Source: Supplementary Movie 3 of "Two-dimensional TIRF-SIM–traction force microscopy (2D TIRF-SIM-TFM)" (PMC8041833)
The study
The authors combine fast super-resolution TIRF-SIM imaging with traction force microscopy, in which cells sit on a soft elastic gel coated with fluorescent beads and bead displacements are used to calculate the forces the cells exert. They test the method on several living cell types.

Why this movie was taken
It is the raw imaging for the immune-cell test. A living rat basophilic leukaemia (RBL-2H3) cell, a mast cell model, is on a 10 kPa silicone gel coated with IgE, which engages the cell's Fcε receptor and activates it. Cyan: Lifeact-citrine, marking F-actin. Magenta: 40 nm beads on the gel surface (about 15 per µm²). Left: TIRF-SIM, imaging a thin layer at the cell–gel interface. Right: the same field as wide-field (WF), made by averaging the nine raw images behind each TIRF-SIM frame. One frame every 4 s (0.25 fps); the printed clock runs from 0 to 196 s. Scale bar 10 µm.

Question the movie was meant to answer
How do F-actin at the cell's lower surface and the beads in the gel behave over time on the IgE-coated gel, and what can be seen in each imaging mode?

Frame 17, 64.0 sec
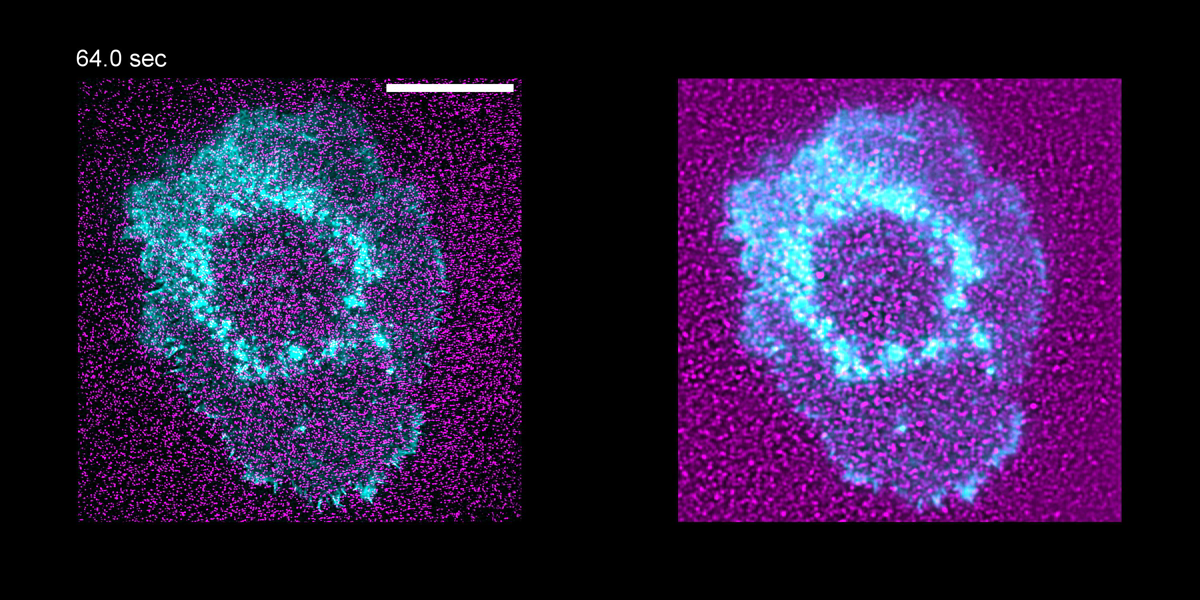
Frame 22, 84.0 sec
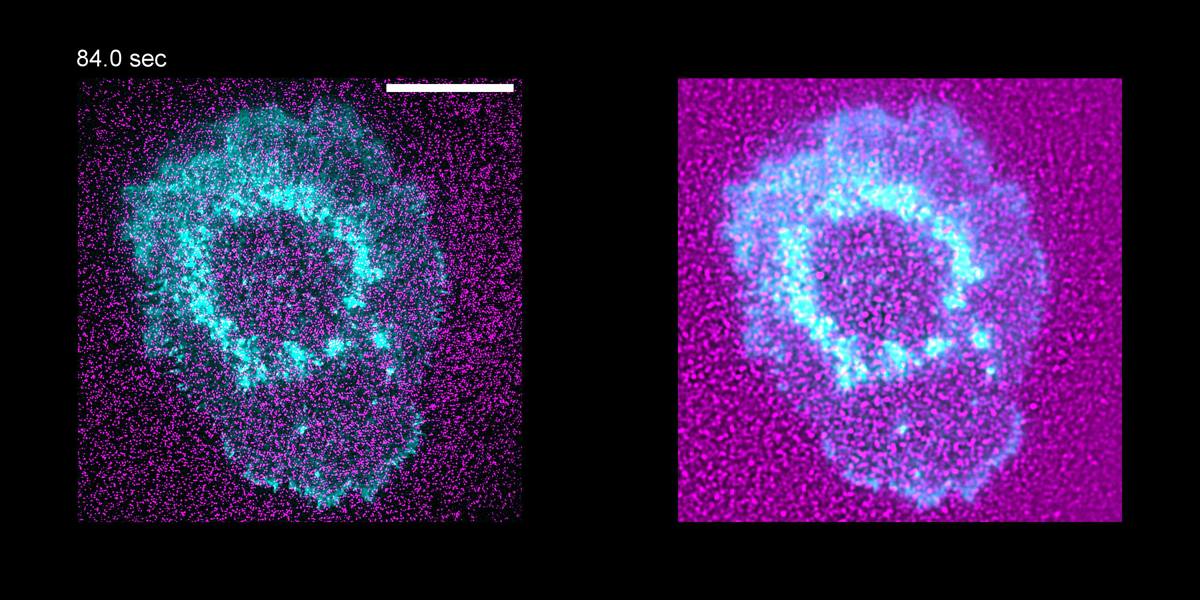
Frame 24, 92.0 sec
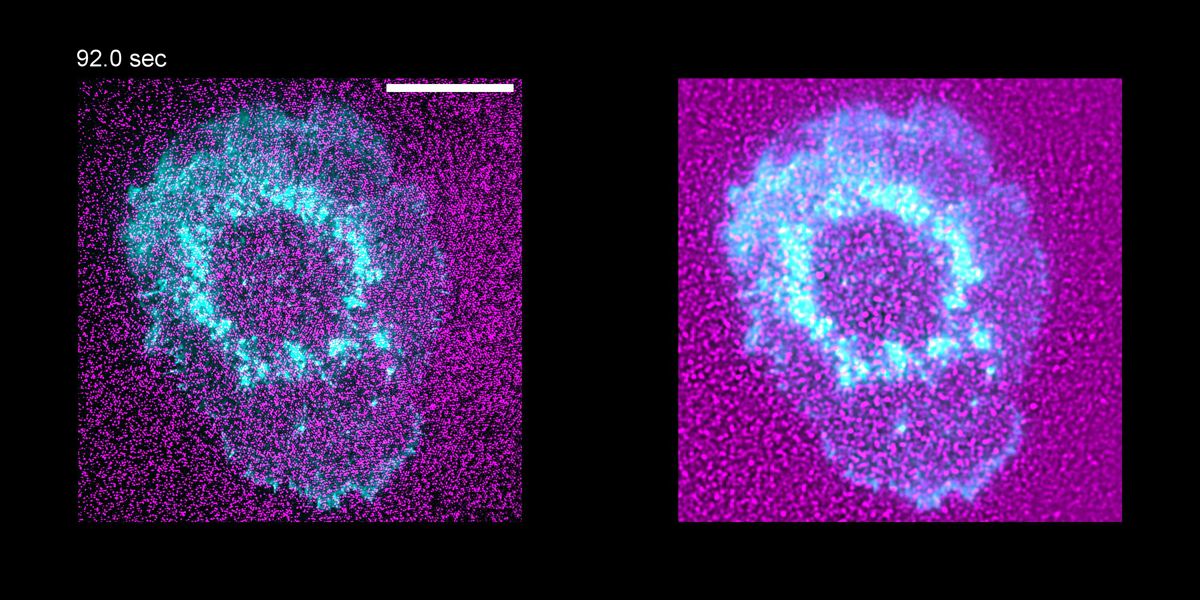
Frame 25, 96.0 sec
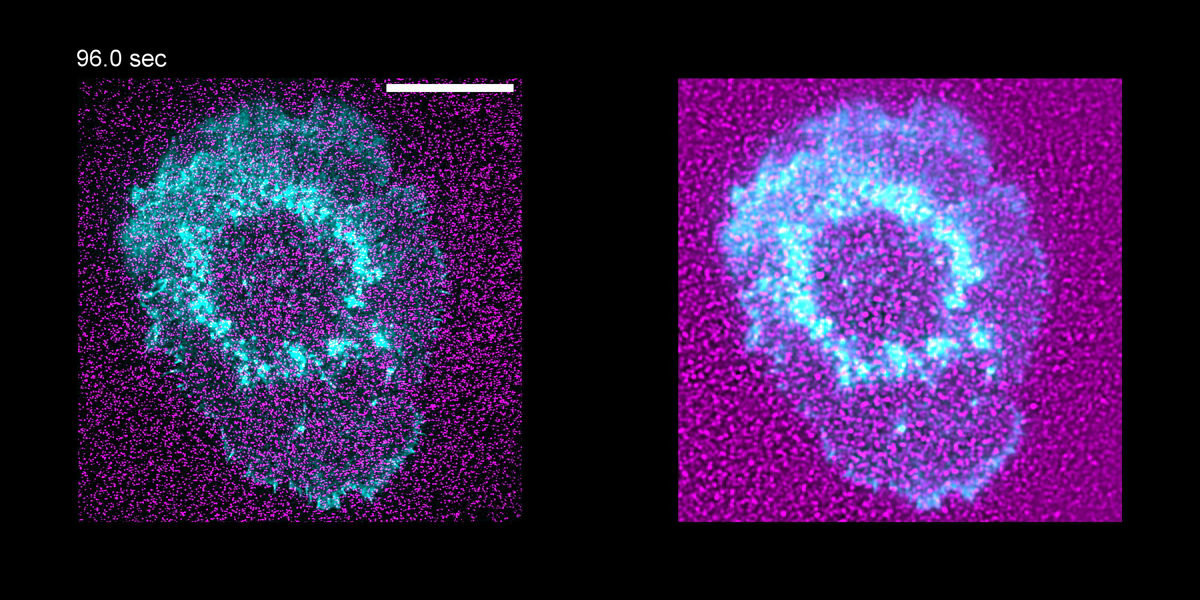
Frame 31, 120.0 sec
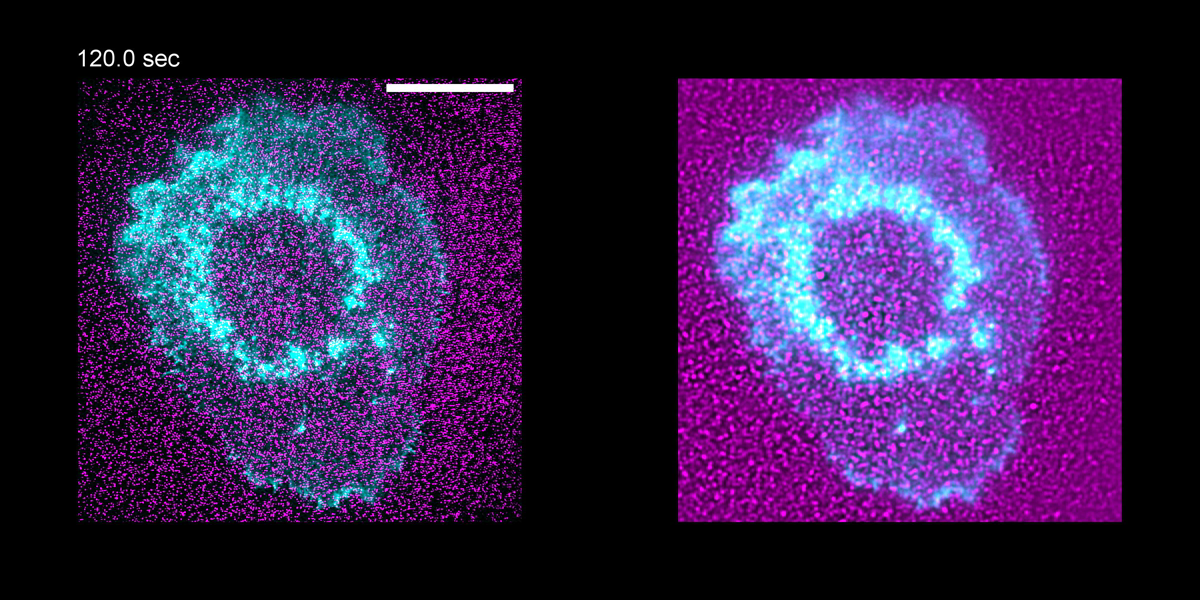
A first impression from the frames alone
Two protrusions on opposite sides share a bleb-like cycle: actin-poor expansion, then an actin outline, then stall or collapse. Seen: the notch sheet spreads smooth and Lifeact-poor, gains a faint curved edge at about 88-92 s, breaks up by 104 s and is followed by a dense actin edge. The thin-flank lobe also emerges dim and smooth from about 132 s and stalls near 168-172 s. It then gains a bright streak along its former base and a curved rim by 184-196 s, and draws in slightly. Established: in blebs, membrane expands without cortex, the cortex reassembles under it, and retraction follows, sometimes leaving an actin scar at the old cortex. Inference: these may be flattened, pressure-driven protrusions on the IgE surface rather than Arp2/3 lamellipodia. The notes describe each event but do not link them as one programme.

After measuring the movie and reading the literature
Mast-cell edge lobes: no shared bleb-like cycle
Two edge protrusions of one activated mast cell really do grow and partly draw back, but only one of them is clearly poor in actin while growing, and the 'smooth first, rim later' order of the other is mixed up with the microscope drifting in and out of focus.

An activated mast cell spread on a gel constantly pushes out and withdraws parts of its edge. The first reader proposed that two such protrusions share a bleb's life: actin-poor membrane swells, gains an actin outline, then stalls or collapses. The tests that could prove this (a membrane marker, inhibitors, held focus) cannot be run on this movie. In one cell, both protrusions are real, but the described order holds in one of two.

That one is the notch sheet. A dim tongue appears at 52-64 s, spreads sideways between two bright lobes, gains a thin edge near 84-96 s, and breaks up by 108 s into bright tips, after which a dense actin front advances. Once the haze already present in the empty notch is removed, it carries only about a quarter to a half of the thin flank's Lifeact, and its outline forms when focus is poor, so refocusing did not make it. It re-enters ground that bright actin held at the start.

The flank lobe does not follow the order. It grows about 1.15 µm in 40 s and then draws back about 0.45 µm. Its Lifeact is close to that of the flank it grows from, roughly 0.8 to 1.3 times depending on the measure. A curved rim is already visible at 148-152 s, during growth. It fades at 156-180 s and returns from 184 s, as bead sharpness also falls and recovers; rim prominence correlates with sharpness at r=0.84 over 16 frames. Focus is not the whole story: blurred to match, the rim at 188-192 s remains stronger than before, lobe actin rises late, and the streak at its former base brightens from 156 s in poor focus. But that brightening starts before the stall, and similar streaks occurred three times before any lobe.

The simplest reading is lamellipodial undulation. In the nearest paper, RBL cells imaged the same way undulated in 35 of 35 spreading cells, and transient lamellipodia are known to collapse, form bundles and re-protrude. Blebs begin devoid of F-actin. Much of this cell's margin also advances. The actin-driven mechanism is inferred, not seen.

What stays open is the notch sheet: low actin and a quick first step could mean pressure, or membrane lifting and re-pressing. One event cannot decide. The source paper's text passages and Fig. 2 mention only radial spreading; the page images of its supplement were not viewed, and no opened movie offers an independent RBL replicate.

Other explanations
1) Pressure-driven flattened bleb with cortex reassembly: about 10% for the lobe, about 20% for the notch sheet. For the sheet: Lifeact-poor growth, concave start, quick first step, thin outline before collapse. For the lobe: late rim, late actin gain, small draw-back. Against: blebs start devoid of F-actin (PMC3989058), the lobe does not look so; the sheet starts as a tongue filling sideways and breaks up into bright tips. Lifeact also binds unpolymerised actin and haze is high, so not excluded.
2) Membrane already there, pressing closer to or lifting from the gel (both panels use TIRF excitation): about 25% for the notch, about 10% for the lobe. For: break-up coincides with refocus at frames 25-27. Against: the sheet appears at frames 14-17 in good focus and its edge moves outward. Untested without a membrane label.
3) Wholly focus artefact: about 5%; edges and areas really change. Focus as a main contributor to the lobe's apparent rim timing: about 65%.
4) One programme shared by both: not supported, since 1 of 2 events shows the order; about 10%.

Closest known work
Nearest: PMC6405992 (passages read): same cell line, Lifeact-citrine and TIRF-SIM; lamellipodium makes continuous undulations in 35 of 35 spreading cells, mean spreading 58.5 nm/s, with late lamellipodial retraction. Differs: coverglass rather than gel; single lobes not followed in the passages read. Left as new: only a per-lobe description in one cell, and one Lifeact-poor sheet of unknown cause.
PMC3914813 (passages read): transient lamellipodia protrude, lose filament density, retract with bundle formation and re-protrude; like the notch collapse followed by dense actin. Differs: model and epithelial data.
PMC3989058 (passages read): bleb review; growing bleb devoid of F-actin, then cortex, possible stalling and retraction. Resembles the notch sheet's order; the lobe differs by having actin from the start.
PMC7028084 (search result only, a check, not opened): partial Arp2/3 loss triggers blebbing in T cells.

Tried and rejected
Outline at threshold 14 followed haze, not the cell; replaced by 36. A first rim score returned zero in frames with an obvious rim; replaced by peak prominence, which detects the visible rims. Edge speed against rim Lifeact over the whole margin: |r| below 0.08 at all lags; uninformative, since the threshold edge fixes rim brightness, and it supports neither reading. Bar estimate of 141 px in a check corrected to about 127. My earlier claims that the notch sheet matches the flank in Lifeact and that the lobe is at or above it were dropped: haze in the empty notch and the lobe-mask mean spoke against them.

